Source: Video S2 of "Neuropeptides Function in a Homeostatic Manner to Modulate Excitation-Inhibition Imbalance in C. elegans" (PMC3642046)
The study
The authors work with Caenorhabditis elegans carrying acr-2(gf), a gain-of-function mutation in a nicotinic acetylcholine receptor subunit of the cholinergic motor neurons. Earlier work showed that this mutant has spontaneous convulsions, scored as visible shortenings of the body. They combine it with mutations in genes for making, releasing or sensing neuropeptides and test locomotion and convulsions.

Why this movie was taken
It shows an adult sbt-1(lf); acr-2(gf) double mutant. sbt-1 encodes a chaperone needed by EGL-3, an enzyme that processes neuropeptide precursors; the allele is a null. A companion movie shows acr-2(gf) alone. Plain greyscale view of a freely moving worm on an agar plate, single panel, no fluorescent marker. The methods describe young adults filmed for 90 s at 5 frames per second; the roughly 450 distinct frames fit this, but the legend does not state timing. No clock or scale bar.

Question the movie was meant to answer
How does an adult lacking sbt-1 in the acr-2(gf) background move, and does its body visibly shorten, and how often?

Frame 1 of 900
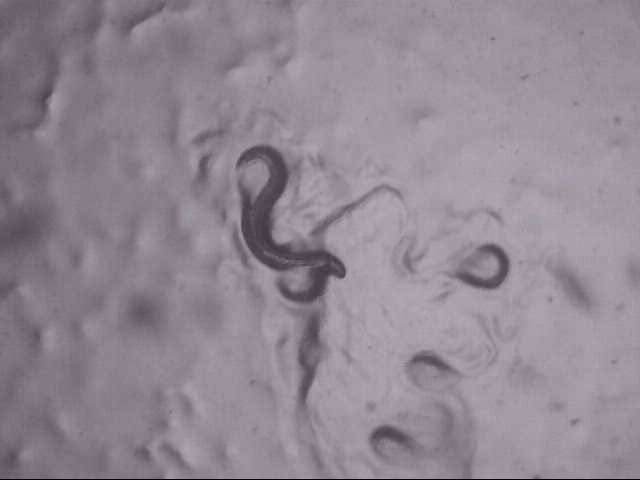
The adult crawls by alternating contraction of its dorsal and ventral body-wall muscles. Cholinergic motor neurons excite muscle on one side and also drive GABA neurons that relax the opposite side, so a bend travels along the body while overall length stays nearly constant. ACR-2 is a subunit of an acetylcholine-gated channel on the cholinergic neurons. In earlier work, acr-2(gf) overactivated these neurons and silenced GABA neurons downstream, so that body muscle convulsed and the worm briefly shortened [PMC2787625]. This animal also lacks SBT-1, so EGL-3 should process many neuropeptide precursors poorly. Peptides seem to pull both ways: losing flp-1 and flp-18 increased acr-2(gf) convulsions, whereas losing UNC-31, which releases most peptides, reduced them [PMC7272019]. The net effect here could be either.

At this moment, the adult can still bend its muscles in opposite directions, because its body forms a deep S, with a tight curve toward the thin end and an opposite curve at mid-body. A worm can shorten while keeping its bends, so one frame cannot say whether both sides are also contracting together. The tight curves may reflect exaggerated bending, or merely a turn. The blunter end, with a bright line inside that suits a pharynx, is probably the head; it folds over a dark curved mark that could be a groove or another worm. Grooves in the bacterial lawn record earlier crawling, but not necessarily by this adult.

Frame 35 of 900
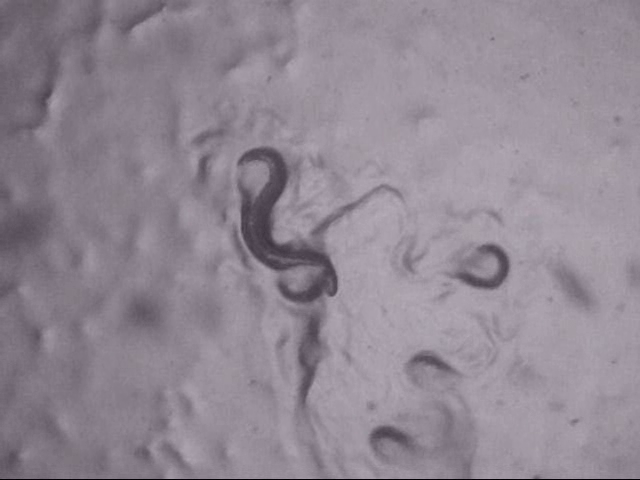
The adult moves its head while the rest of the body holds its posture, so no propulsive wave is travelling. The head bends toward the dark curved mark by about frame 12, relaxes partway around frames 19–29, then bends again. The S-shaped trunk stays in place throughout, and the thin far end slips only slightly along its groove, over about 3 s if the methods' timing applies.

Head muscles are driven largely by nerve-ring motor neurons, whereas ACR-2 acts in cholinergic neurons of the ventral cord that bend the trunk. Local head swings can therefore continue while the trunk circuit is quiet or holding tone; the movie cannot separate these two states. Body length along the midline stays the same within error, so the animal shows no shortening here. So short a quiet stretch could simply lie between convulsions, so it does not yet show what losing SBT-1 does to their frequency.

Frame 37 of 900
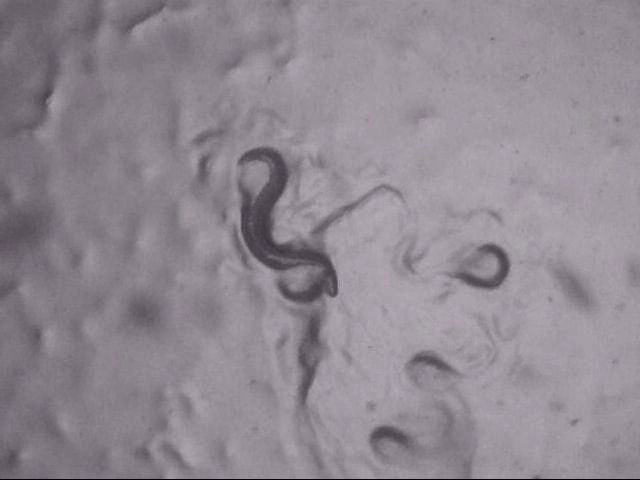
The adult holds its posture: the trunk keeps the same S, the far curve stays put, and the head remains bent beside the dark curved mark. Only about 0.2 s passes if the methods' timing applies, so this adds one or two samples to the quiet stretch.

Unchanged bends mean that the balance of dorsal and ventral muscle tone has not visibly shifted. A convulsion would need muscle on both sides to contract together, pulling the two ends closer along the body, and the animal shows no such shortening. The movie cannot tell whether the cord's cholinergic neurons are quiet or steadily active, and the interval is too brief to bear on how losing SBT-1 affects convulsion frequency.

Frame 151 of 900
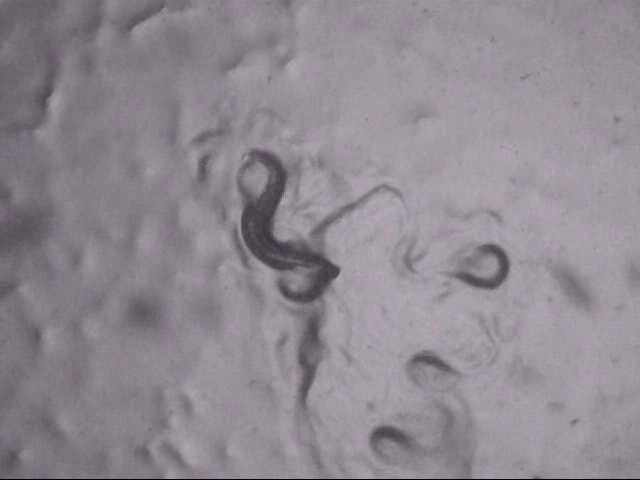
The adult has its first convulsion: muscle on both sides contracts together and the body shortens while keeping its S. Until about frame 94 the head reaches away from the curved mark, then by frame 109 its tip turns outward. From about frame 113 it sweeps back toward the mark, and between frames 121 and 145 both ends draw in along the body, within about 2.4 s if the methods' timing applies. The thin far end withdraws along its groove and the head becomes a blunt stub. Midline length falls by roughly 15%, though head tilt may exaggerate this, and the trunk thickens by nearly a tenth, as a shortening fluid-filled body should.

Simple backing up would push the far tip outward along its groove, and head curling alone would neither move that tip nor thicken the trunk. This is what acr-2(gf) should produce by raising excitation and weakening GABA inhibition, so losing SBT-1 has not abolished it; one event gives no rate. The body is still short at frame 151, and the animal has made no forward progress.

The nearby curved dark forms have not moved either, so some may be grooves rather than worms.

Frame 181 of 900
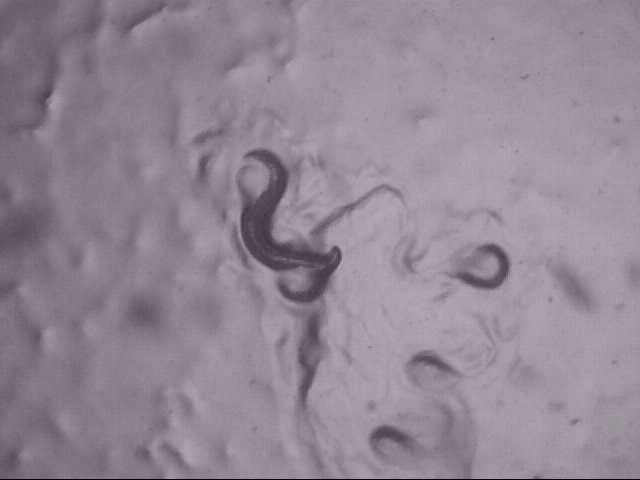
The adult relaxes after the convulsion and lengthens again. The head turns gradually away from the curved mark from about frame 151 and is hooked to the opposite side by frame 176. The thin far tip extends back along its groove from about frame 169, and by frame 181 the body has regained more than half of the lost length. This takes about 3 s if the methods' timing applies, slower than the contraction.

Return of the far tip together with growth of the head end fits both sides letting go, which head uncurling or a backward slip alone would not give. The hook to one side needs stronger contraction of muscle on that side, so one-sided head bending resumes before the trunk has fully relaxed. No bend travels along the trunk and the animal makes no net progress.

The head moves off while the curved mark stays put, so the mark is probably a groove or a still worm rather than part of this animal.

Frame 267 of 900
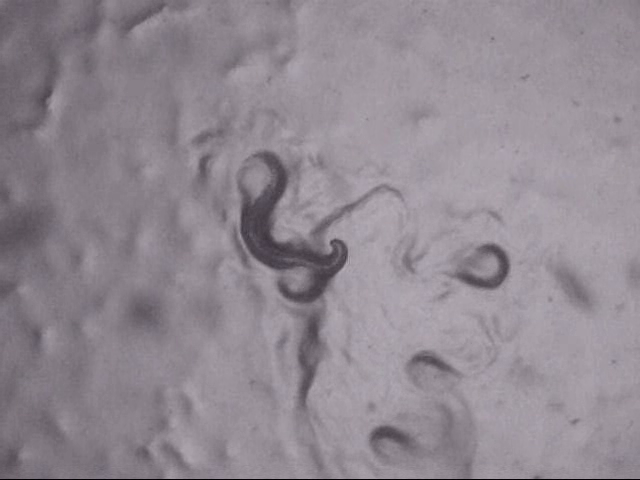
The adult finishes relaxing, then bends its head tightly to one side. From frame 181 to about 224–239 the head lengthens outward as a tapered tip while the body regains the rest of its length, about 6 s of slow recovery if the methods' timing applies. From about frame 245 the tip curls, and by frame 267 it is a tight hook toward the trunk. Such one-sided curling needs stronger muscle contraction on the inner side, so it looks like head bending or foraging rather than contraction of both sides together.

The trunk holds its S with no travelling wave, and length along the curled midline is still near its relaxed value at frame 267. The thin far tip, however, starts to slip inward along its groove over the last frames, so both ends may be starting to draw in again; the hook alone explains only the head. Loss of SBT-1 leaves local bending possible here.

The curved mark stays fixed as the head moves independently, so it is probably a groove or another, still worm.

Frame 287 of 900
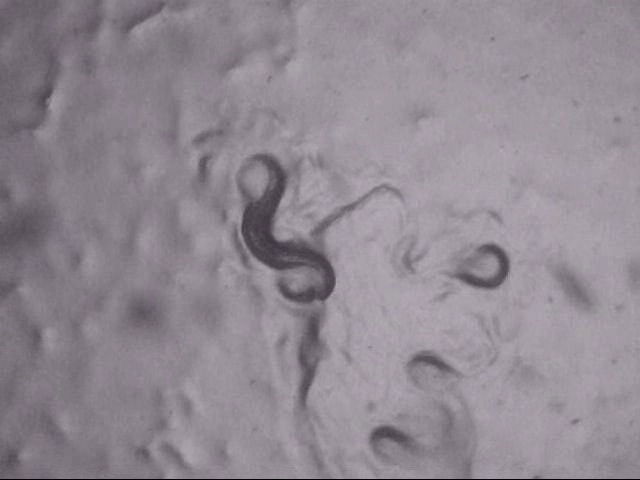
The adult probably shortens a second time, more weakly, while its head swings from one side to the other. The far end draws in from about frame 265, the trunk shifts toward its own midline from frame 269 to 287, and midline length falls by about 5% in about 2 s if the methods' timing applies. The curled head makes that figure uncertain, but the trunk also thickens slightly, which favours some contraction of both sides over head bending alone.

The head adds a reciprocal bend on top of this. The tight hook opens by about frame 274, the tip points almost straight outward at frame 277, and by frames 280–284 it has curled the opposite way, where it stays. Muscle on the formerly shortened side must relax as the other side contracts, so head muscles still alternate despite acr-2(gf) and the loss of SBT-1, probably under head motor circuits.

The new bend extends back to the front of the trunk, but the rest keeps its S and no wave travels onward. The head now lies along the fixed curved mark, which makes a groove worn by repeated sweeps more likely than another worm.

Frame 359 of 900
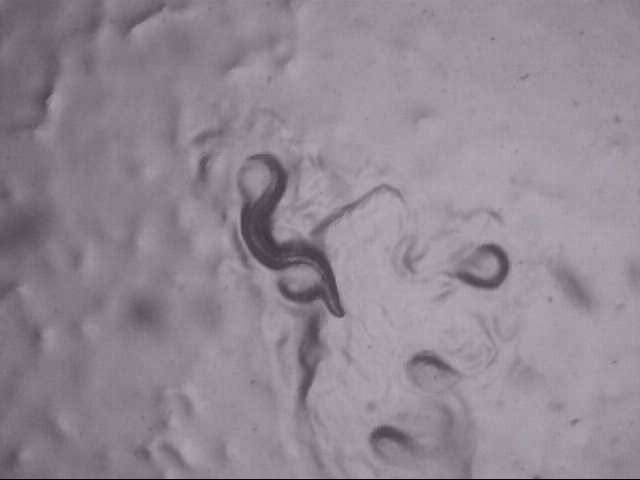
The adult relaxes from the second shortening while its head uncurls. The tip emerges from the curl by frame 311, points outward by about frame 323, then creeps farther through frame 359. Midline length rises by about a tenth to its relaxed value, and the trunk settles back toward its earlier line. This takes about 7 s if the methods' timing applies, against 1–2 s for the contraction, so gradual release of muscle on both sides seems likely, with some uncurling by the inner side of the neck.

The bend at the front of the trunk opens too, while the rest of the S holds. Slow lengthening after a fast shortening matches the recovery that followed the first convulsion, which supports reading the previous event as one. Nothing propels the animal here; whether losing SBT-1 or acr-2(gf) keeps the trunk still cannot be told from this animal alone.

The curved mark stays behind unchanged as the head leaves it, again favouring a groove.

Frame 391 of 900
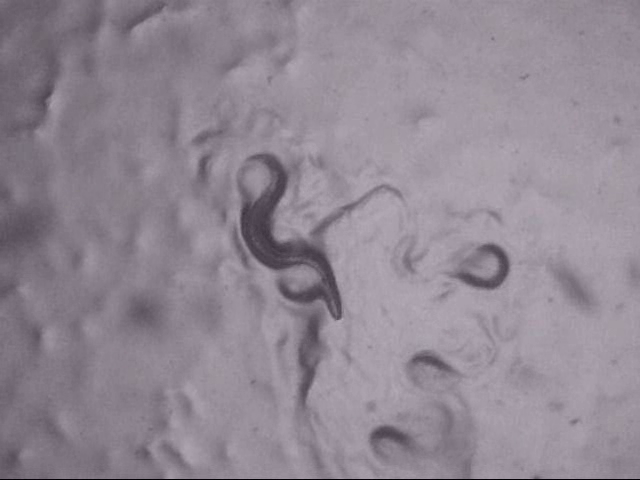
The adult is almost still: its trunk and far curve keep the same bends for about 3 s, if the methods' timing applies, and only the head moves. The head creeps slightly until about frame 380. By frames 386–391 its tip has lost its slight outward turn and points more nearly along the line of the neck, a little closer to the fixed curved mark. This small local change probably reflects a shift in muscle tone between the two sides of the head.

Because the far end does not draw in and the trunk does not shorten, this is a rest between convulsions, with the body at its relaxed length. The trunk's held S still cannot distinguish low motor activity from steady, balanced tone, and no wave starts to carry the animal forward or backward.

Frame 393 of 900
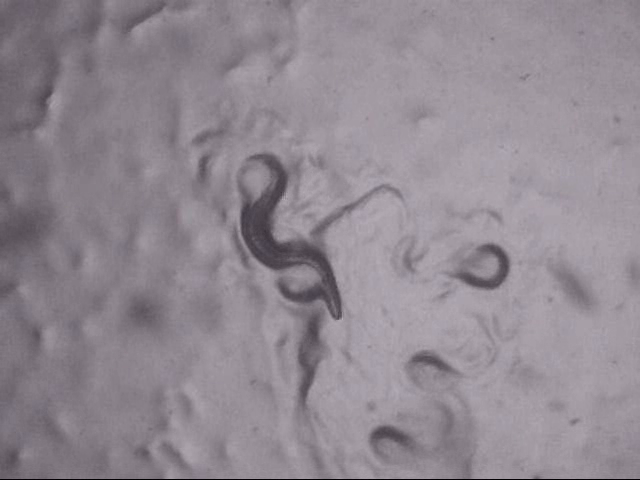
The adult holds its posture: the presumed head, the S-shaped trunk and the far curve all keep the bends they had at frame 391, so neither side's muscle tone has visibly changed. Only about 0.2 s passes if the methods' timing applies, roughly one new camera sample, and the slight lightening across the whole field is a change in exposure rather than movement.

The two ends do not draw closer along the body, so I count no convulsion. The small turn of the head tip seen by frame 391 persists without leading into a larger swing or a trunk wave, which fits a local shift in head muscle tone. So short an interval adds almost nothing on how losing SBT-1 affects convulsion rate.

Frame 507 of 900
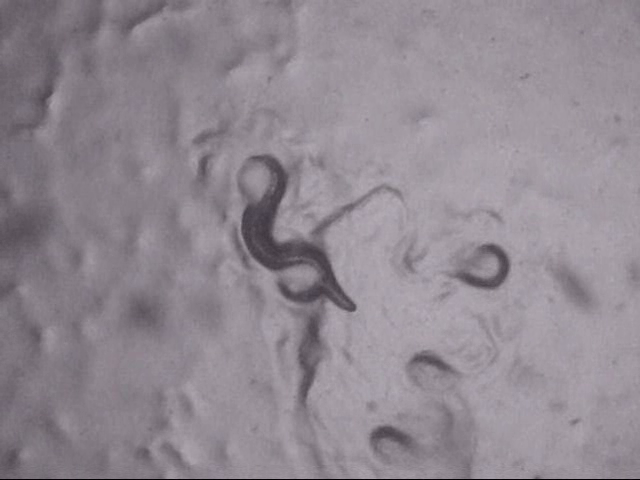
The adult convulses again, then slowly recovers its length. From about frame 413 the head curls toward the curved groove while the thin far end draws in and the trunk shifts inward as a whole. Midline length falls by about a tenth by frame 431 and by a little more by frame 445, within 2–3 s if the methods' timing applies, and the trunk thickens slightly. A sharp neck fold could shorten the look of the head but would not also move the tail and trunk, so muscle on both sides has probably contracted together, as acr-2(gf) favours. This is about 15 s after the previous shortening began.

At frame 450 the tip kinks outward while the neck is still bent, which fits head muscles being controlled in separate segments. The head then reaches away from the groove on a new line, the trunk settles back, and by frame 507 full length has returned, about 6 s after the shortest point. Fast contraction and slow release repeat the pattern seen before. No wave enters the trunk, so the animal still makes no clear progress.

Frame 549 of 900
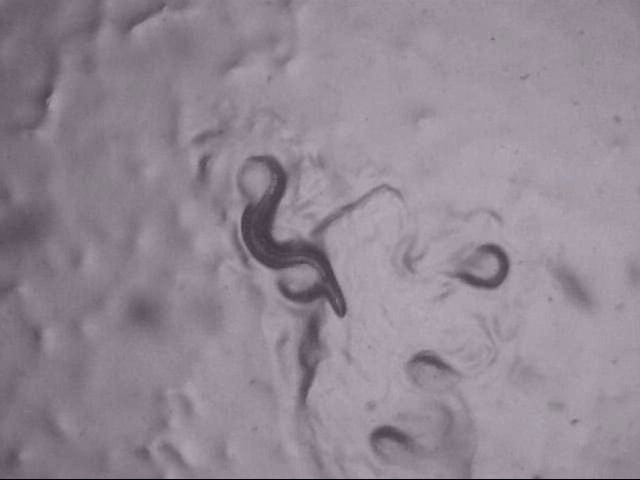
The adult pauses with its head extended, then swings it back toward the curved groove, so muscle on the groove side of the neck now takes over from the opposite side. For almost 3 s, if the methods' timing applies, the neck holds its line and only the tip turns slightly farther outward, by about frames 528–535. Between frames 535 and 542, within about 0.7 s, the tip loses that turn and the whole front end sweeps toward the groove, with a small further shift by frame 549. A quick swing after a hold suggests active contraction, probably driven by head motor neurons, rather than slow loss of tone.

The front end keeps about the same length as it swings, and the trunk's S and the far curve do not tighten together, so I count no convulsion. The bend also stops at the front of the trunk. Head and neck muscles still alternate sides, yet they again fail to start a propulsive wave; whether the trunk is inactive or holding balanced tone remains unresolved.

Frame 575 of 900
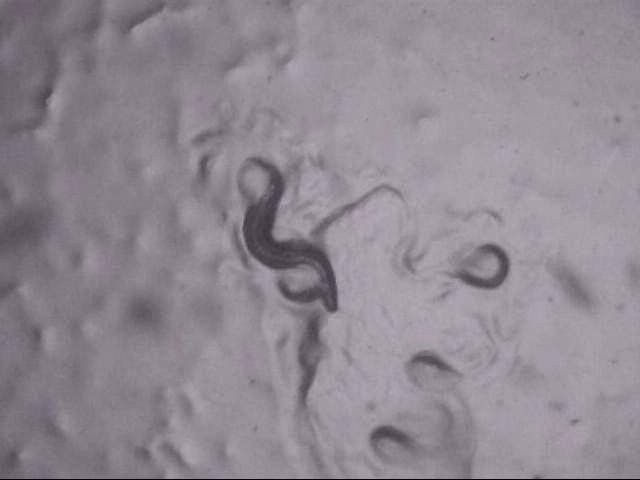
The adult bends its head tip and neck in opposite directions, then convulses as the front end starts to curl toward the curved groove. From about frame 553 to 565 the tip hooks away from the groove while the neck behind it bows toward it. This again suggests that neighbouring head and neck muscles are controlled separately. The hook weakens by frame 573 and is gone by frame 575.

Over those last frames, from about frame 567, the far curve pulls inward and the whole trunk shifts, while it keeps its S. Midline length drops by about 8% within about 1 s if the methods' timing applies, with the front end blunt and still only slightly curled. Both ends drawing in so quickly fits contraction of dorsal and ventral muscle together, which acr-2(gf) favours; neck curling cannot move the tail bend. This follows the previous shortening by about 15 s. No propulsive wave crosses the trunk.

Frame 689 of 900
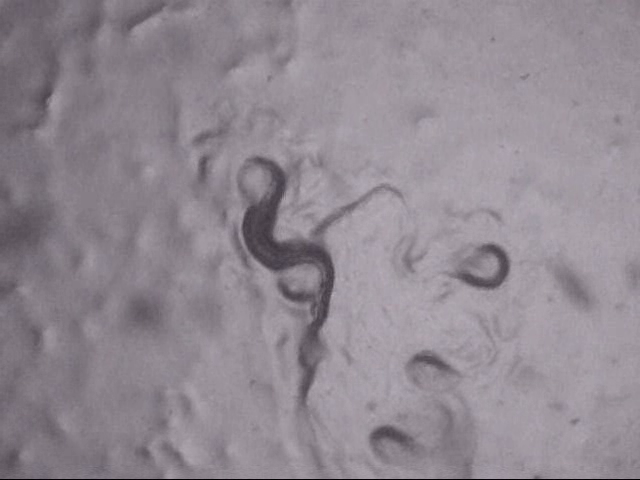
The adult completes the curl begun at frame 575, then relaxes and lengthens. The trunk stays drawn in until about frame 590 while muscle on the groove side of the neck bends the front end round onto the curved groove by frame 594. The head has opened by frame 613 and points away from the trunk by frame 632, about 4 s later if the methods' timing applies. Over the same frames midline length climbs back by almost a tenth, and the tail bend returns outward by about frame 650. Contraction of both sides therefore gives way slowly, after an onset of about 1–2 s.

The mid-trunk does not settle all the way back to its former line, so part of the shift remains; each cycle may leave the animal a little farther headward. Over the next few seconds the tip only creeps outward, reaching toward the old track by frame 689, with the body at its relaxed length. No propulsive wave starts from this head movement.

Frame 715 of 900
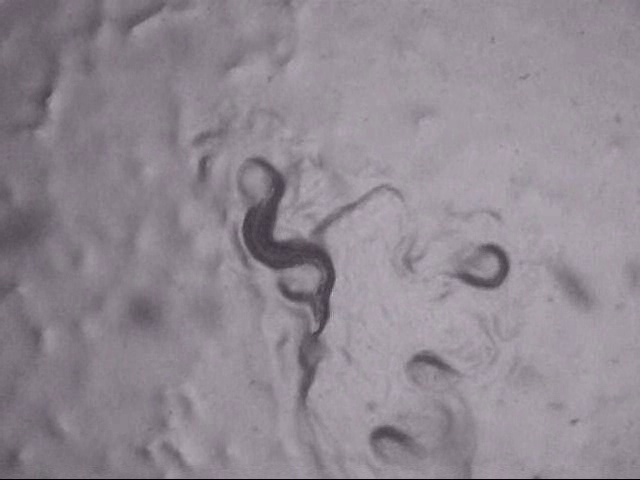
The adult pulls its extended head back, then reaches out again, while the rest of its body keeps its length. Between frames 689 and 698, within about 1 s if the methods' timing applies, the tip leaves the old track and becomes blunt as it turns slightly outward. The trunk does not jump inward as it did in the earlier shortenings, and midline length stays within error of its relaxed value. I would therefore read this as local head bending, with a small withdrawal of the tip, rather than a convulsion.

From about frame 700 the tip narrows and extends, then hooks toward the curved groove by frame 715, so muscle on the groove side of the head takes over. Meanwhile the tail bend slides gradually headward without springing back. With the head reaching out at the same time, this looks like a slight forward creep by the whole animal, though no propulsive wave is visible. Some 12 s or more of rest have now passed since the last convulsion began.

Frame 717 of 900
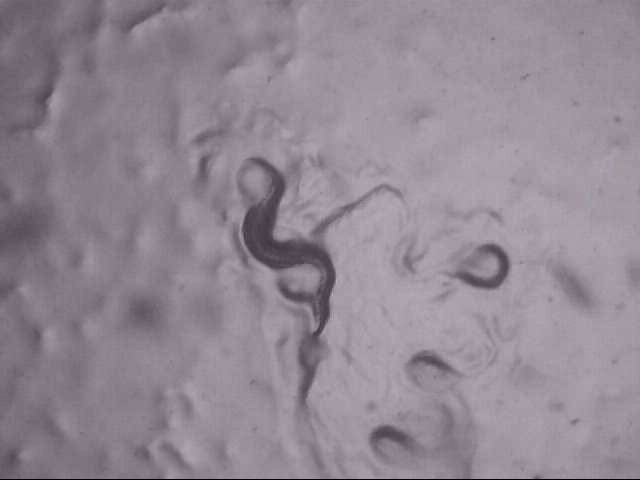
The adult holds its posture, with the head still hooked slightly toward the curved groove and the trunk's S nearly unchanged. Muscle tone on the two sides has therefore not visibly shifted over about 0.2 s, if the methods' timing applies. The slightly crisper outlines and altered tone affect the whole field and are not a contraction.

The two ends do not draw closer, so I count no convulsion. The animal stays in the rest phase that followed its last shortening, and so brief an interval says nothing about how losing SBT-1 affects the rate.

The hooked tip tapers to a fine point here, partly because it meets the dark edge of the old track. The bright line inside this end and its independent swings still favour the head, and the opposite end is the thinner, tail-like one.

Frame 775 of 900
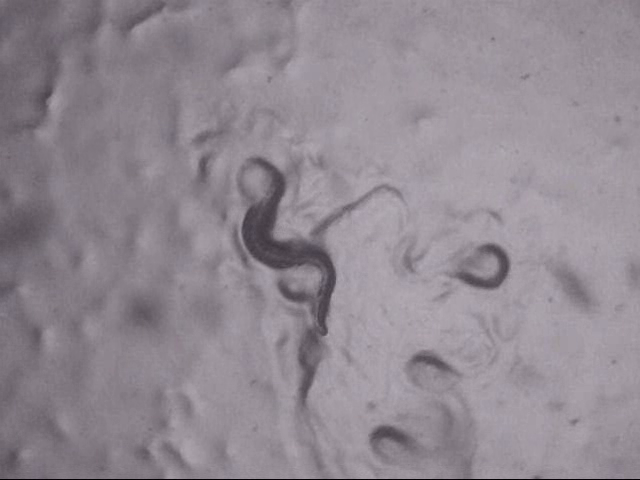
The adult swings only its head tip from the groove side to the opposite side, so head muscles keep alternating while the trunk circuit shows no new output. The hook toward the groove is gone by frame 727, about 1 s later if the methods' timing applies. The tip then points nearly along the neck for about 4 s and, between frames 765 and 775, turns outward and pulls back very slightly. A quick turn after a hold suggests fresh contraction on the outer side of the tip, probably driven by head motor neurons, rather than slow loss of tone.

The trunk's S and the far curve stay in place, so I count no convulsion and no propulsive wave. The blunt, outward-turned tip resembles frame 698, again without the trunk drawing in, so a local head bend is enough to produce that appearance. By now about 20 s have passed since the last convulsion began, longer than the earlier gaps of about 15 s.

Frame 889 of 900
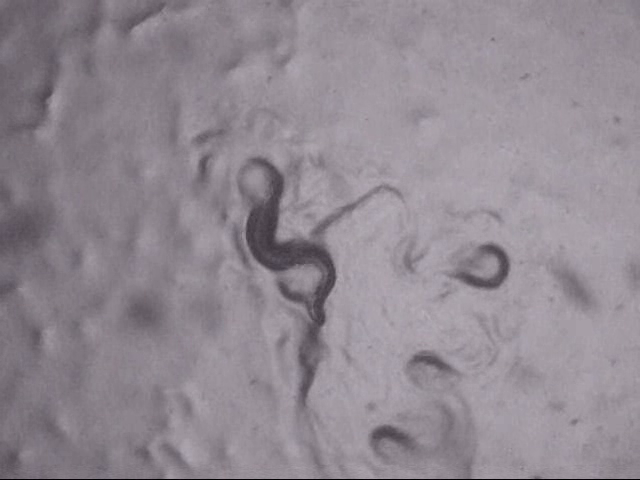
The adult convulses once more, with the largest trunk shift so far. Between about frames 784 and 800 the tail bend pulls in by roughly a quarter of the body's width and the whole trunk moves with it, while the head curls toward the groove. Midline length falls by about 7% in about 1.5 s if the methods' timing applies. The trunk thickens only slightly, so the shortening is modest, but a head tugging the body along would not also reduce length. It begins about 22 s after the previous one.

The head lies along the groove by frame 813, uncurls by frames 835–870, and is blunt and turned outward at frame 889. Length returns over about 6–7 s, and the tail bend moves back most of the way, but the mid-trunk stays at its new line. The animal therefore seems to ratchet a little headward: both ends draw in, and the head end regains more ground than the tail.

Near the end of the movie, this adult has shown poor locomotion and several repeated weak convulsions. Whether SBT-1-dependent peptides raise or lower their rate needs comparison with acr-2(gf) animals.

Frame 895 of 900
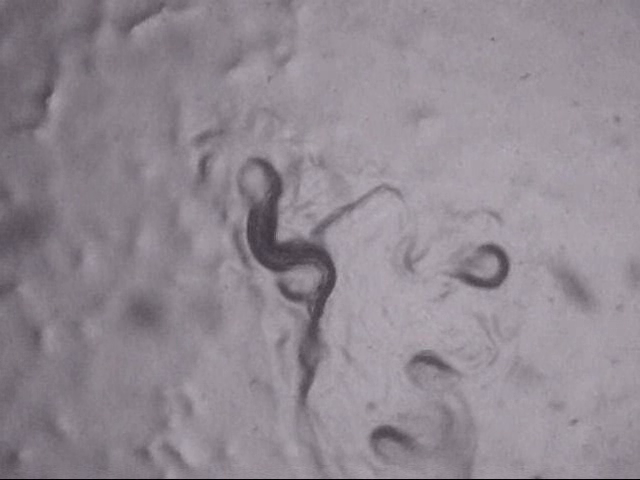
The adult releases the outward hook of its head and straightens the tip along the neck, so muscle on the outer side of the tip must lose tone, probably with some pull from the groove side. This happens between about frames 889 and 895, within a few camera samples if the methods' timing applies, fast enough to suggest active contraction on the groove side rather than slow relaxation.

The rest of the body is not still: over the same frames the tail bend begins to draw inward, smoothly from one sample to the next, while the mid-trunk barely moves. The earlier convulsions also opened with the tail bend drawing in as the head swung toward the groove, so this may be the start of another. The shift is still small and a body pulled by its bending head would look similar, so I would not count it yet. No wave enters the trunk. The tip's fine taper comes partly from meeting the dark old track.

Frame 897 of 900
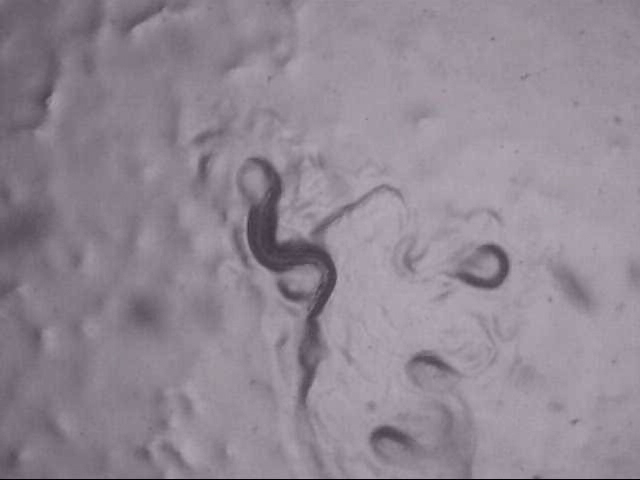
The adult keeps moving rather than holding its posture: the straightened head tip starts to swing toward the curved groove and the neck bows slightly outward behind it, so muscle on the groove side is contracting. The tail bend draws in a little farther over the same 0.2 s, if the methods' timing applies. The sharper outlines affect the whole field and are not a contraction.

The inward slide of the tail bend has now continued steadily for about a second, which strengthens the case that a new convulsion is beginning, although the shift remains smaller than in the previous event. No trunk wave appears. The clearer outline shows the head meeting the old track, so part of the fine taper seen at frame 895 was groove rather than body.

